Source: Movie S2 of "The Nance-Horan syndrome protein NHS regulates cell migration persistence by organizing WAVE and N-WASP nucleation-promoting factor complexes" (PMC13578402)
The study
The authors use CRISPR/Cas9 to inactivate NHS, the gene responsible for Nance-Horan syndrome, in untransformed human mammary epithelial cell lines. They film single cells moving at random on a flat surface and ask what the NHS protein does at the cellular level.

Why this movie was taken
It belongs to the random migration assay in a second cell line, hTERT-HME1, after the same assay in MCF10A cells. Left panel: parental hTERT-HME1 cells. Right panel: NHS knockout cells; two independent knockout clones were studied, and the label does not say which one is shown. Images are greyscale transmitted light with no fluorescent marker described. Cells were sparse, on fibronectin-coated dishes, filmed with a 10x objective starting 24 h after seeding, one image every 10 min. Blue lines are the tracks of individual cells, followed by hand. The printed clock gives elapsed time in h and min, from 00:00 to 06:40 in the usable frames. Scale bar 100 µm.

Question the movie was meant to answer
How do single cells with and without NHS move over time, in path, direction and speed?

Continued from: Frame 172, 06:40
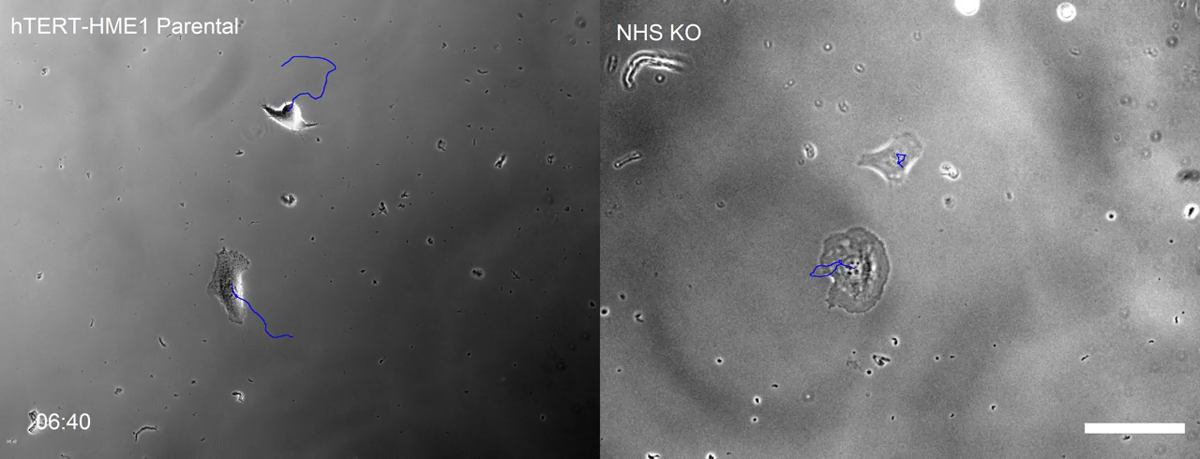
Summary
Each cell crawls by extending a lamella, probably through Rac- and Arp2/3-driven actin assembly, and by retracting its rear, probably through myosin contraction. The parental cells started polarised and mostly kept an identifiable front. The upper one released an anchored tail abruptly between 02:10 and 02:20, turned about 90° by 03:40, switched fronts from about 04:50, and contracted sharply between 06:30 and 06:40. The lower one turned between about 02:30 and 03:20 and then advanced steadily, apart from a brief tail re-extension around 05:40.

The NHS knockout cells adhered, ruffled, polarised and released rear adhesions, so none of these steps strictly needs NHS. The large cell broke symmetry by 01:20, stepped away by 02:10, stalled by 03:40, retraced its path and by 06:40 had moved past its starting point on the reversed heading. Its spread area stayed roughly constant over this last reversal. The smaller cell kept remodelling its corners but stayed in place. Its difficulty seems to lie in holding one front rather than in making protrusions.

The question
Partly. The parental cells ended about 45 µm (upper) and 80 µm (lower) from their starts, after paths of roughly 140 and 95 µm, giving displacement-to-path ratios near 0.3 and 0.9. The large knockout cell travelled about 90 µm but finished only about 15 µm away, and the smaller one never went more than about 15 µm from its start; both ratios are below 0.2. The 03:40, 05:20 and 06:40 frames show this: open parental tracks against folded knockout tracks. The knockout cells therefore had less net displacement and straighter travel was rarer. Speed is less clear: the large knockout cell matches the lower parental cell at about 14 µm/h, while the upper parental cell is faster (about 21 µm/h) and the smaller knockout cell slower.

The companion MCF10A movie points the same way. Its two tracked knockout cells loop back to within about 25 and 55 µm of their starts after some 200 µm each, whereas the parental cells finish about 270 and 110 µm away; two knockout cells re-expressing NHS fall in between or near the parental range by displacement. In other work, depleting the relative NHSL1 strongly increases persistence in single MCF10A cells [PMC10272187], so the trend here is opposite and NHS may not act as NHSL1 does. With two cells per genotype in this movie, and an upper parental cell that also turned, it cannot establish an NHS effect or show that both clones behave alike.

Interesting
1. The large knockout cell swapped front and rear (03:10–05:20), whereas the parental cells more often turned. NHS might stabilise an established front. The reversal is clear, and looping knockout tracks recur in the MCF10A movie, but the upper parental cell also switched fronts, so the link to NHS remains tentative. Rac and myosin reporters, with NHS re-expression in both hTERT-HME1 clones, could test this.

2. The smaller knockout cell kept anchored corners and remodelled without travelling. Balanced tension, strong adhesions or weak protrusion could each hold it. The stalling is clear, but the cause is a guess, and the tracked MCF10A knockout cells kept travelling, so stalling is not a general result of losing NHS. Labelled paxillin, traction force microscopy and kymographs of edge dynamics would separate these possibilities.

3. The upper parental cell released its tail suddenly (02:10–02:20) and lost its fan within 10 minutes at the end. Tension overcoming adhesion could explain both, but the last event could also be early mitotic rounding or injury. I am confident of the shape changes and unsure of their causes. Longer, faster imaging with myosin, adhesion and DNA markers, plus mild myosin inhibition, would help.

